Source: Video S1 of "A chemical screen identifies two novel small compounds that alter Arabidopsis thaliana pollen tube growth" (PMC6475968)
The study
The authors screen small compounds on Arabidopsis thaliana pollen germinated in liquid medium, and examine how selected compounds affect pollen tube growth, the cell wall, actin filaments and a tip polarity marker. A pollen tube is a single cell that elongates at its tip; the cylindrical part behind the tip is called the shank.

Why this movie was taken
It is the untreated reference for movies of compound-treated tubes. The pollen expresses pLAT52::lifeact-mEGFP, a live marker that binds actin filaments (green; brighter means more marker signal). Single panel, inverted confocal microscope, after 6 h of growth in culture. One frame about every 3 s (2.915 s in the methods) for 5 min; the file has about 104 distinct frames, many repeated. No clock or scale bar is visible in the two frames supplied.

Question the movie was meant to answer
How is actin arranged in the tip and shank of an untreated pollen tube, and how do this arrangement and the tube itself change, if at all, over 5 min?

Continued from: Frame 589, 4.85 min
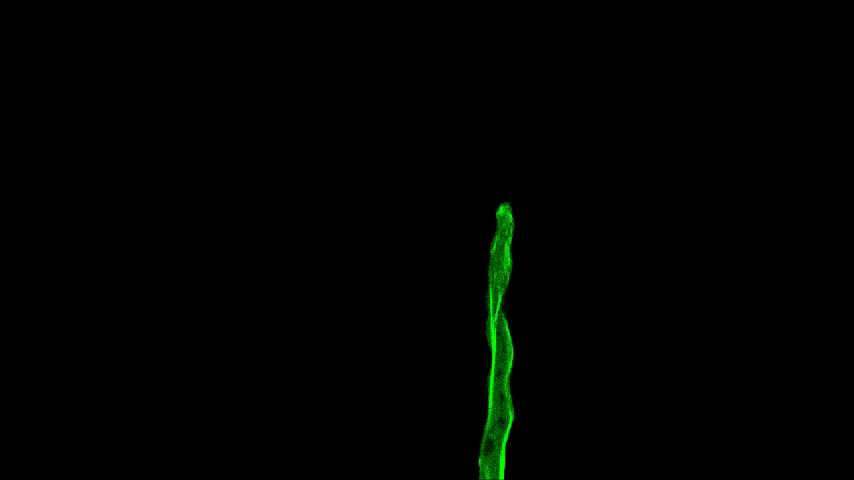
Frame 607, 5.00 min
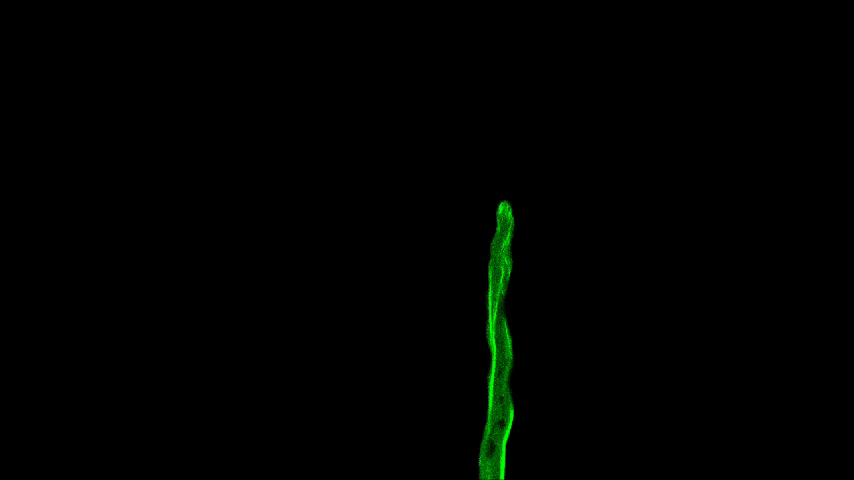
The shank briefly loses and then extends its forked route through the neck, while the tip advances a little under one-tenth of a tube width in 9 s. The fork's wall-side arm fades first and the other arm loosens into near-parallel strands. Within the last 3 s both arms reappear, reaching forward by about one more tube width. Such fast reach fits existing filaments aligning and bundling, with some refocusing, better than assembly alone. The thick side cable splays off the bulging wall and then fades along mid-shank but stays bright farther back, so the handover to the opposite-wall track continues. The larger pockets barely move.

At the tip, lifeact leaves the single shoulder for both flanks, stronger on the earlier side, and a strand trails obliquely rearward. The slanted dome rounds again without turning. Across 5 min this untreated tube grew nearly two initial tube widths without stopping, though its last minute was about 30% slower than its second and its dome ended about a third narrower. Its fringe and cables were repeatedly remodelled meanwhile: its polarity outlasts any one actin arrangement.

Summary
A pollen tube extends only at its dome, where turgor stretches soft wall and vesicles supply new material. In other work, shank actin cables carry streaming and a subapical fringe helps direct vesicles (PMC7744591). Here the tip advanced almost two initial tube widths in 5 min while bends behind it stayed fixed. Growth never stopped, but it slowed: the rate fell by about 15% after 2.57 min, and the last minute was about 30% slower than the second.

Lifeact in the fringe kept shifting between flank patches (0.00, 2.57 min), mesh and arch (3.61 min), often within seconds. In the shank, one long side cable formed by 1.24 min, and an opposite-wall strand and neck crossing were present by 2.57 min. A dominant track reached almost to the fringe by 3.17–3.61 min; by 5.00 min the main route followed the opposite wall. Bundling and partner exchange probably explain most changes, with some refocusing. Three dark pockets moved tipward faster than the tip in the first minute, paused, drifted back briefly (about 1.9–2.3 min), edged forward, then drifted rearward from about 3.3 min. Leans never became a definite turn.

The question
This tube held actin in a subapical fringe, usually strongest along the flanks with a dimmer apex or core (0.00, 2.57, 3.61 min), and in mostly lengthwise shank cables, often near the wall (1.24, 3.61, 5.00 min). Both were remodelled repeatedly within seconds, yet the tip kept growing; comparing 0.00 with 5.00 min shows elongation clearly. The movie answers the question clearly for the general arrangement, its changes and growth, but only partly for mechanism. One optical plane cannot separate assembly, severing, bundling and refocusing. Lifeact itself bundles actin and slows growth when strongly expressed in tobacco tubes (PMC5540898). One tube without a scale bar cannot give absolute rates or the normal range, and its untreated status rests on the file identification.

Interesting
1. The growing tip narrows by about one-third (0.00 versus 5.00 min, already evident at 3.61 min), leaving a shoulder in the wall, as growth slows. The secretory zone may be shrinking, possibly as the earlier neck formed. Narrowing in this plane: fairly sure; cause: unsure. Test: z-stacks for true diameter, with tip-polarity and pectin markers over longer growth.

2. The main route moves from one wall to the other (1.24 and 3.61 versus 5.00 min), with strands repeatedly rearranging in the neck. Constrictions may bring bundles close enough to exchange partners. Handover: fairly sure, though tilt contributes; role of the neck: a guess. Test: fast volumetric imaging of straight and constricted tubes, with crosslinker mutants.

3. The three larger pockets reverse together, keeping nearly constant spacing of about one tube width while they can be followed, as a wall fleck stays put (3.86, 4.85 min). A smaller pocket can move the opposite way (4.21 min). They may be a linked train, such as the male germ unit, whose sperm cells move forward and back with pauses in Arabidopsis tubes (PMC7921805); vacuoles in shared flow remain possible. Shared reversal: sure; identity: a guess. Test: nuclear, sperm-cell and vacuole markers with actin, under myosin or microtubule inhibition.

